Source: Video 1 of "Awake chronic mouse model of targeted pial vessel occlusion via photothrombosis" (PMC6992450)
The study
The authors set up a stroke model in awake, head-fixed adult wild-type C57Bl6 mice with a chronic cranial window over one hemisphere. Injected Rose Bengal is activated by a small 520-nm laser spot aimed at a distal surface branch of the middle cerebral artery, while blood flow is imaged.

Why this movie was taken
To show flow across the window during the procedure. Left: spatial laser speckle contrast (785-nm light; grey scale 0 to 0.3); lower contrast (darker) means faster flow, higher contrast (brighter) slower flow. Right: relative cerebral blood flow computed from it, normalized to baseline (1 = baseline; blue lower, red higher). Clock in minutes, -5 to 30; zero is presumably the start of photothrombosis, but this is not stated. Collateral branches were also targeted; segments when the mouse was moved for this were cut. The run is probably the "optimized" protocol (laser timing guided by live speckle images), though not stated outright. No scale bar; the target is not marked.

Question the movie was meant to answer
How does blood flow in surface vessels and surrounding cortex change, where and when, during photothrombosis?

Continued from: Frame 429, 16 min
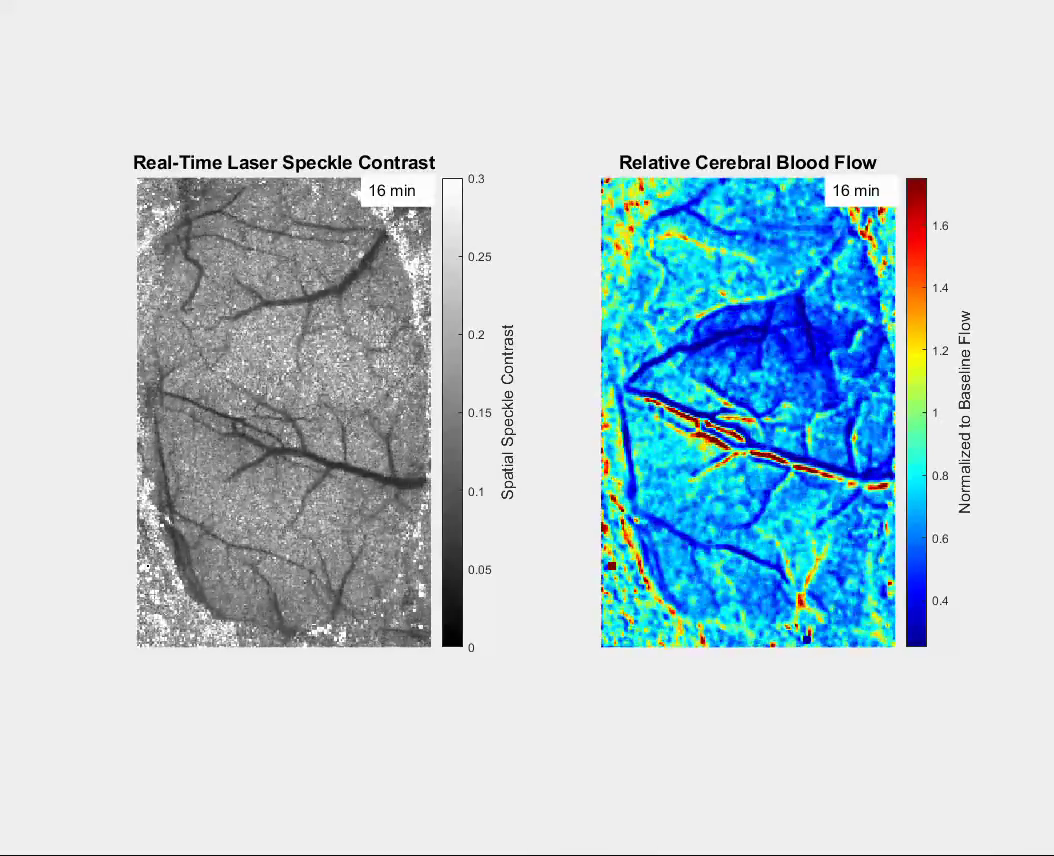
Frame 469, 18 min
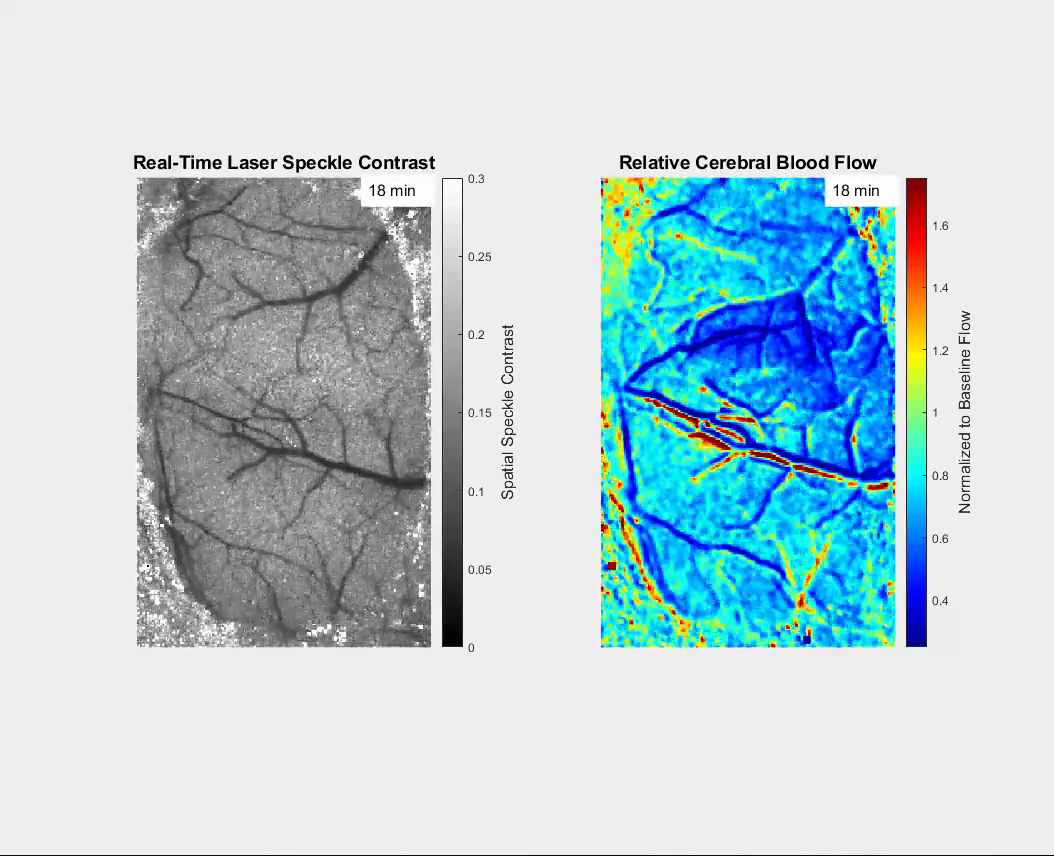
The clot in the targeted branch has probably loosened briefly and then re-formed. Near 16.7 min the branch reappears in speckle as a nearly continuous fast-flowing line from the shared root into the core, then fades again within about 10 s. Such flickering fits platelets breaking away and reaggregating on injured endothelium, as suspected at 2-3 min. The winding vessel at the core's distal end fades while the branch is open and returns afterwards, as expected if it is a collateral whose driving pressure falls when the branch refills. The surrounding core stays near 0.55, so this refilling was too short or too weak to restore its capillary flow. The reopening also argues against a fixed, extending clot as the sole cause of the core's deepening at 16 min.

At 17 min perfusion rises across the whole window by about 0.1 for a few seconds. It shows no front, so arousal, pressure or an imaging change is more likely than a depolarization. Otherwise both flanks hold near 0.7-0.8 to 18 min, and no surge interrupts this lull. The core remains a sharply bounded ischemic wedge.

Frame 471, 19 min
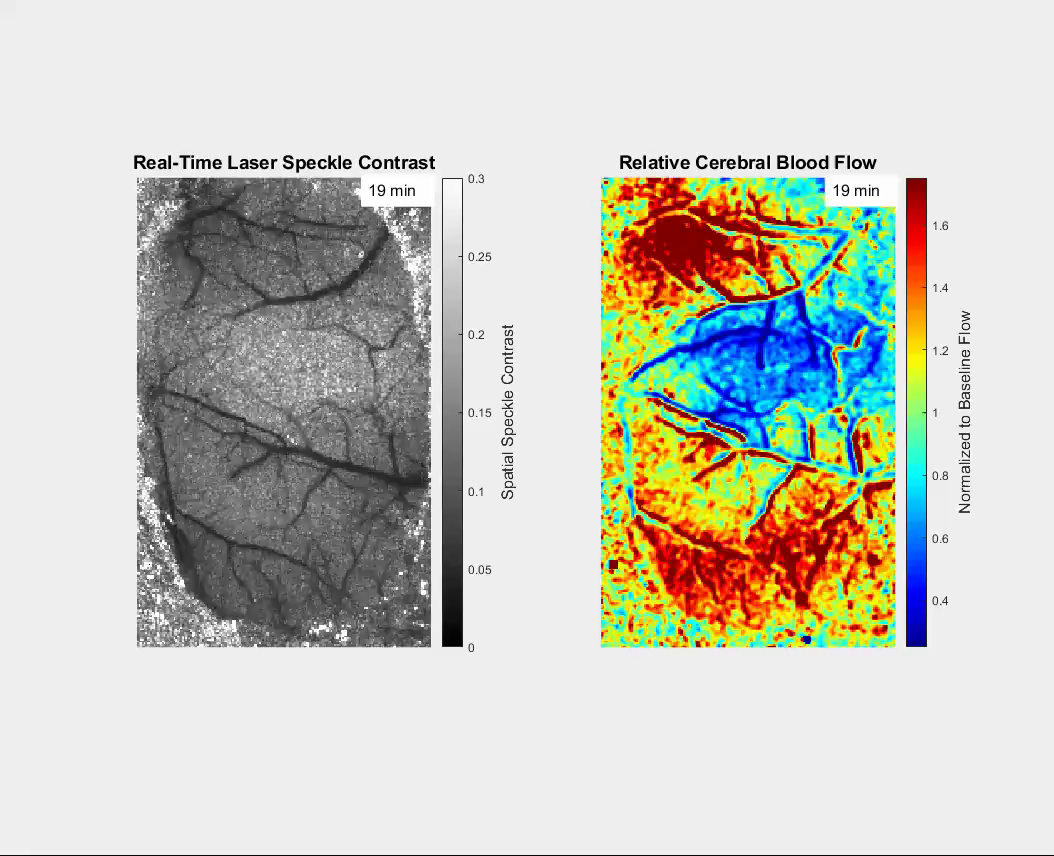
Intense hyperemia is present in both flanks after the lull, so vessels there can still dilate strongly. The change arrives in a single step: tissue goes from about 0.7-0.8 to beyond 1.7 beyond the first trunk and at the far margin past the second, while cortex nearer the second trunk reaches only about 1.1-1.3. Vessels shift at the same moment and new ones appear, so a recording cut probably hides the start of this surge. The outward weighting fits fronts that have already left the core, probably renewed spreading depolarization, but neither its trigger nor its order can be seen, and arousal or a pressure rise remains possible.

The winding vessel at the core's distal end and its side branch are now far more distinct in speckle, which suggests stronger collateral inflow. The targeted branch stays near 0.3 and dark-flow absent along most of its length, and its wedge gains only slightly, to about 0.58. Meanwhile tissue between the wedge and the middle of the second trunk falls to about 0.5-0.6, perhaps through local constriction or a change during the cut. Displaced vessel edges make flow within the trunks and root unreliable.

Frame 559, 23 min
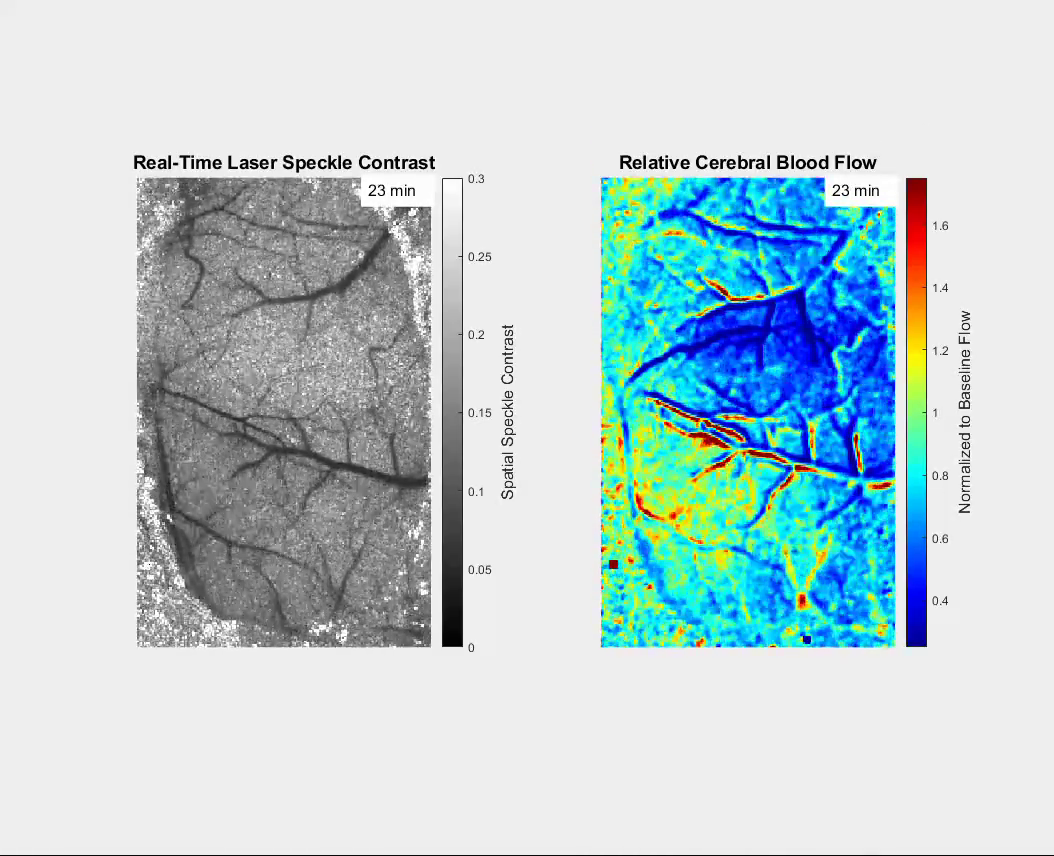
Hyperemic waves still cross the flanks, less often, while the targeted branch opens and closes repeatedly without rescuing the core. The 19 min surge leaves outward and collapses within about 20 s to 0.65-0.9. From 19.3 min a new wave starts near the root beyond the second trunk, exceeds 1.7 there by 19.6 min, then moves to the far margin and distal end; cortex beyond the first trunk follows from its root side outward. This ordered travel favours a spreading depolarization over arousal. From 21 to 22 min both flanks hold near 0.7-0.8, probably through post-depolarization constriction, though a systemic fall could contribute. By 23 min vessels near the root beyond the second trunk dilate again, perhaps a new wave.

The branch refills for roughly 10-20 s at about 18.7, 20.1 and 21.2 min, fitting an unstable platelet plug. At 20.2 min fast flow runs unbroken from the root through the branch into the winding distal vessel, showing that they connect. In the other episodes refilling mostly stops midway, and the winding vessel keeps its flow. The core stays near 0.55 throughout, with parts beside the first trunk near 0.3. Small vessels joining that trunk fall below 0.3, either as veins draining starved tissue or as failing arterial branches.

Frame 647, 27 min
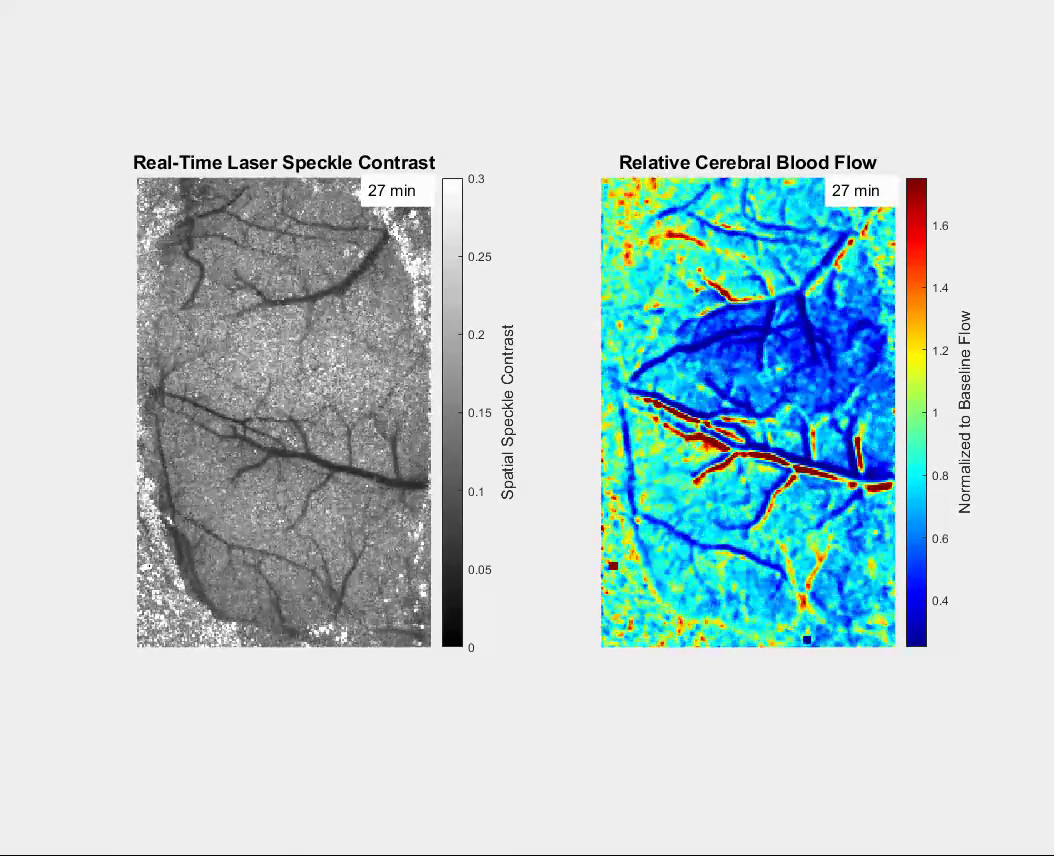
Another strong hyperemic wave sweeps the flanks as the targeted branch reopens for longer than before. Dilation near the root beyond the second trunk exceeds 1.7 by 23.3 min, moves to the far margin and distal end, and appears beyond the first trunk at 23.6 min, spreading outward. This travel favours a spreading depolarization. By 25 min tissue is back to 0.7-0.85, and the artery along the far flank is thinner in speckle, suggesting post-depolarization constriction.

From 23.0 to 23.5 min the branch refills, at its best from the root around its distal bend and into the side branch toward the second trunk. The core gains only briefly, from about 0.5 to 0.64. While this lasts the winding distal vessel fades; once the branch empties at 24 min, that vessel fills strongly and reaches back along the branch's distal stretch, although its middle is empty. This suggests collateral blood entering backwards from a neighbouring territory, as measured in rats after distal middle cerebral artery occlusion (PMC7067739), though direction is not resolved here. At 25.8-26 min the branch refills again and the winding vessel fades again, recovering only weakly by 27 min. Competing pressure from the two ends probably explains the first loss; spasm, clot or targeting could keep it weak. The core returns to about 0.53.

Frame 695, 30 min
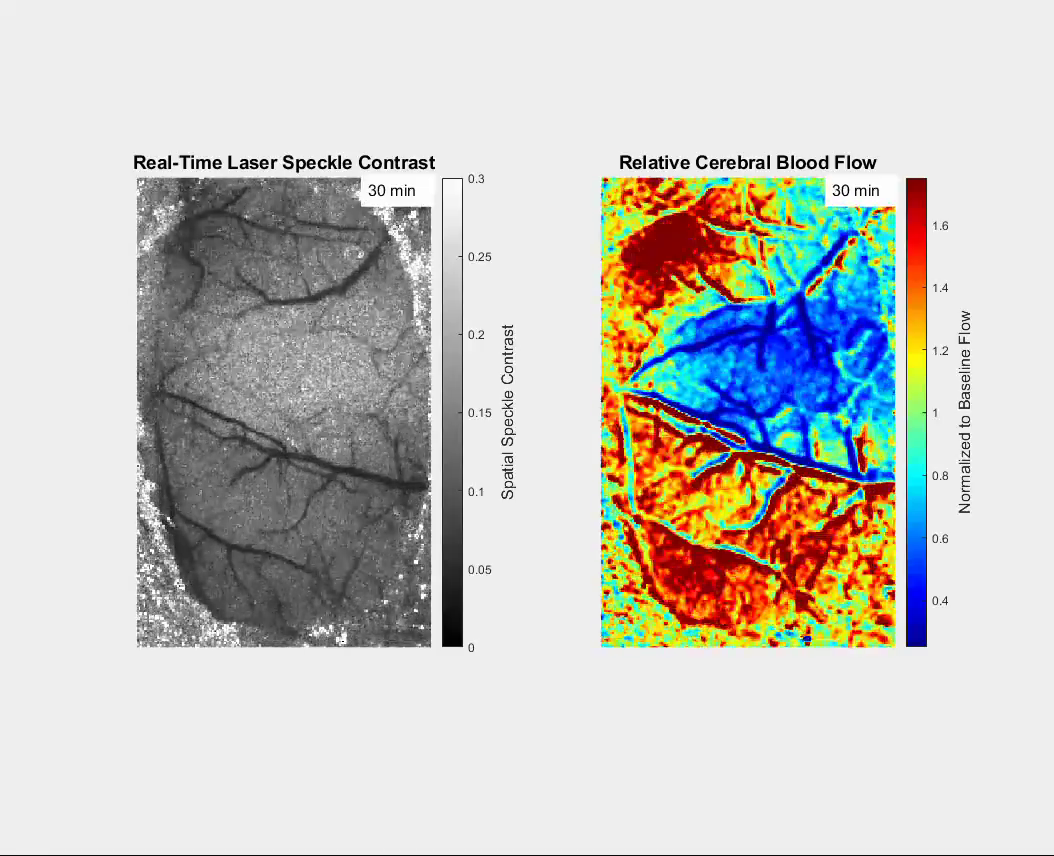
The core remains ischemic while its neighbours become intensely hyperemic again. At 27.7-28.1 min the targeted branch partly reappears in speckle, then fades, probably another brief loosening of the clot. The winding vessel at the core's distal end is nearly invisible during this episode and regains flow from about 28.3 min, so its earlier loss was not a permanent closure. This again fits a collateral that stalls when the branch supplies the same distal stretch.

The core next deepens to about 0.4, just before cortex beyond the second trunk dilates at 29.3 min. That flank then exceeds 1.7 and its slowed artery rebounds; cortex beyond the first trunk follows within about 20 s, first as a patch and then from the root side, while more distal cortex there stays near 0.8. This sequence favours a spreading depolarization, with inverse coupling where supply is poor, over arousal. A vessel shift in this last minute suggests head movement, which could exaggerate the rise. The core's root-facing edge reaches about 0.7-0.8, probably through collaterals, but its centre stays near 0.5, so dilation nearby has not compensated for the occlusion.

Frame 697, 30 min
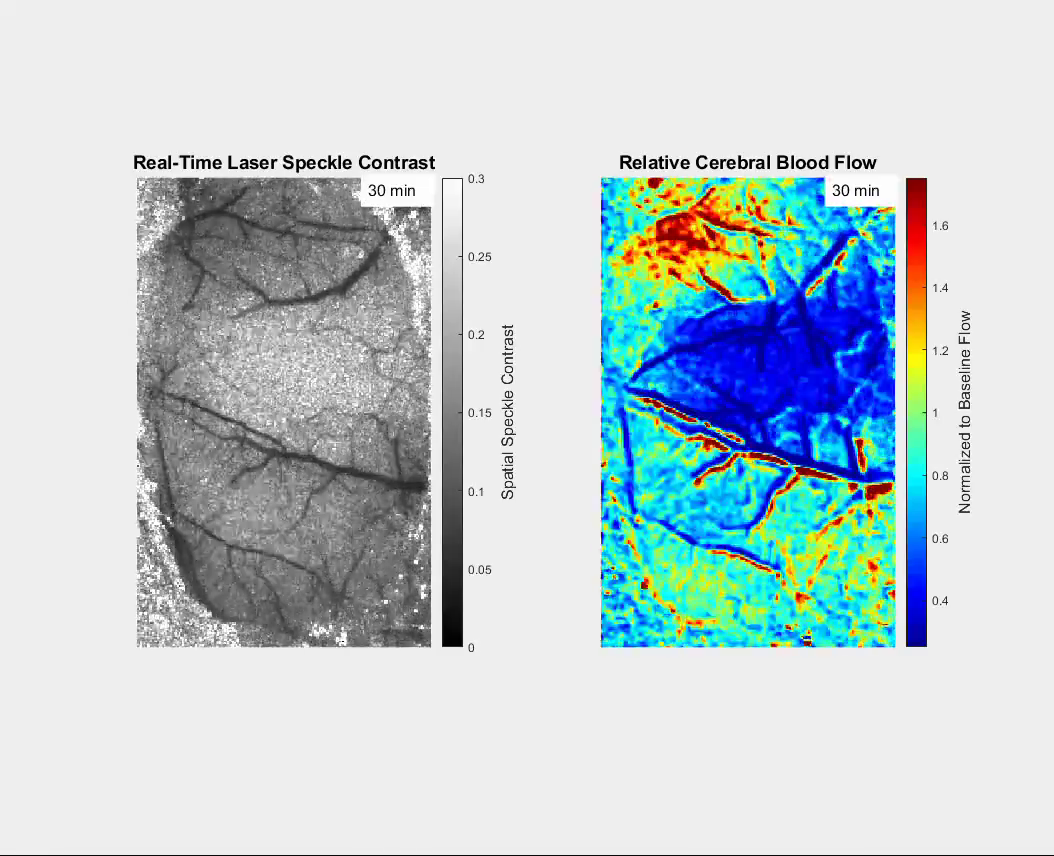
Flow drops across the whole window within about 6 s, and the ischemic core sinks with it. Cortex beyond the second trunk goes from about 1.4 to 0.85, and the core from about 0.53 to 0.4. Its better-perfused edge toward the root falls from 0.75 to about 0.5. Beyond the first trunk the hyperemic patch weakens to about 1.1-1.6 but keeps its place, because the fall is superimposed on it.

A change this fast and this uniform is not a depolarization front, and post-depolarization constriction would be expected to spread more slowly. The head is displaced at the same moment, and speckle contrast rises in the static margin as well, so much of the fall is probably an imaging change; a sudden systemic pressure drop could add to it. It therefore says little about the clot or the collaterals.

The winding distal vessel remains visible within the darker territory, and the targeted branch still shows no restored flow along its middle.

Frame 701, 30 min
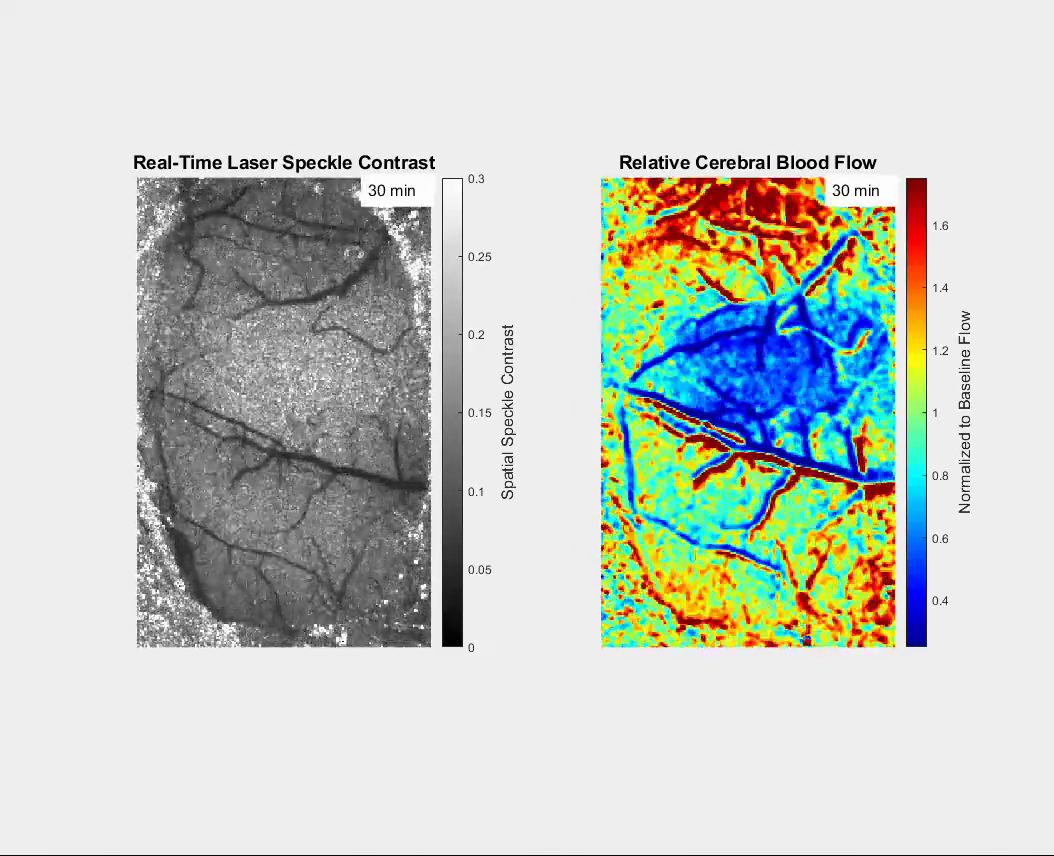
Perfusion across the whole cortex rebounds within seconds, and the core shares in it, so the preceding fall was momentary. The flank beyond the second trunk returns to about 1.0 and the core from about 0.4 to 0.54. A depolarization, which in other studies crawls at a few millimetres per minute, could not lift every region at once; the vessels also shift back, so the end of an imaging disturbance or a pressure rise is more likely.

Beneath this step, the hyperemic wave has moved on. Beyond the first trunk it now peaks in the outermost cortex, past 1.7, with the tissue behind it easing, while beyond the second trunk dilation persists mainly at the far margin. This outward travel matches the earlier waves.

The winding distal vessel gains further and reappears in speckle as a continuous line that fills the distal stretch of the targeted branch, whose middle stays near 0.3. It probably carries collateral blood backwards into this territory. The core's centre remains well below baseline, so collaterals soften the occlusion without compensating for it.

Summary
Pial arteries feed the cortex through penetrating arterioles, and neurons need that flow continuously. From -5 to -1 min the whole window was perfused, fluctuating by about 10%. From 0 min perfusion sagged everywhere to about 0.7-0.75; at 1-3 min the targeted branch lost flow, partly recovered and lost it again, as an unstable platelet clot would. Its territory became an ischemic core, typically 0.65 at first and 0.55 after 15 min, as the area below 0.6 grew.

The surrounding cortex swung between hyperemia above 1.7 and about 0.7-0.8. Hyperemic fronts travelled outward through both flanks, probably with spreading depolarizations: frequently from 3 to 14 min, then, after a lull at 15-18 min, near 19, 20, 23 and 29-30 min. The falls at 11 min and in the last minute lasted seconds, struck the whole window and partly affected the static margin, so they are probably largely imaging or pressure changes. The branch refilled briefly at least seven times from 13 to 28 min without rescuing the core.

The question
The movie answers this partly. It clearly shows where and when flow fell: a lasting tissue deficit between the two large trunks, established by 3 min and still present at 30 min (7, 16, 23 and 30 min frames), despite brief refilling of the branch. Surrounding cortex was not simply spared, since it alternated between strong hyperemia (7 min) and sustained low flow (16 min). Causes are less clear. Without electrical, blood-pressure or behavioural recordings, depolarization, constriction and arousal cannot be separated. Sudden changes with vessel shifts near 4.7, 10, 13.5 and 18.5 min are probably recording cuts, so intervals across them, and any collateral closures, cannot be timed. Displacement makes values within vessels unreliable. Thirty minutes cannot show whether infarction follows.

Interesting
1. From 6 to 13 min successive hyperemic waves ran from the second-trunk flank past the root into the first-trunk flank, but at 13.5-15 min the order reversed, and no wave was seen closing a loop. Separate depolarizations seem likelier than one circling wave. Confidence: moderate for depolarization, low for circling. Test: image calcium or potassium, or record DC potential, alongside flow and behaviour.

2. The winding vessel at the core's distal end is a faint continuation of the targeted branch at baseline. It strengthens after 10 min and usually fades when the branch refills to its distal end, as a collateral fed from the opposite side would. Retrograde collateral flow is known in rats (PMC7067739). Confidence: moderate. Test: two-photon imaging of flow direction, then selective occlusion.

3. The branch refilled for seconds to about 30 s near 13.5, 16.7, 18.7, 20, 21, 23, 26 and 28 min, yet the core gained little. Refilling may be too short, or capillaries may be stalled or constricted. Confidence: high for refilling, low for mechanism. Test: image labelled platelets and capillary flow, with and without platelet inhibition.

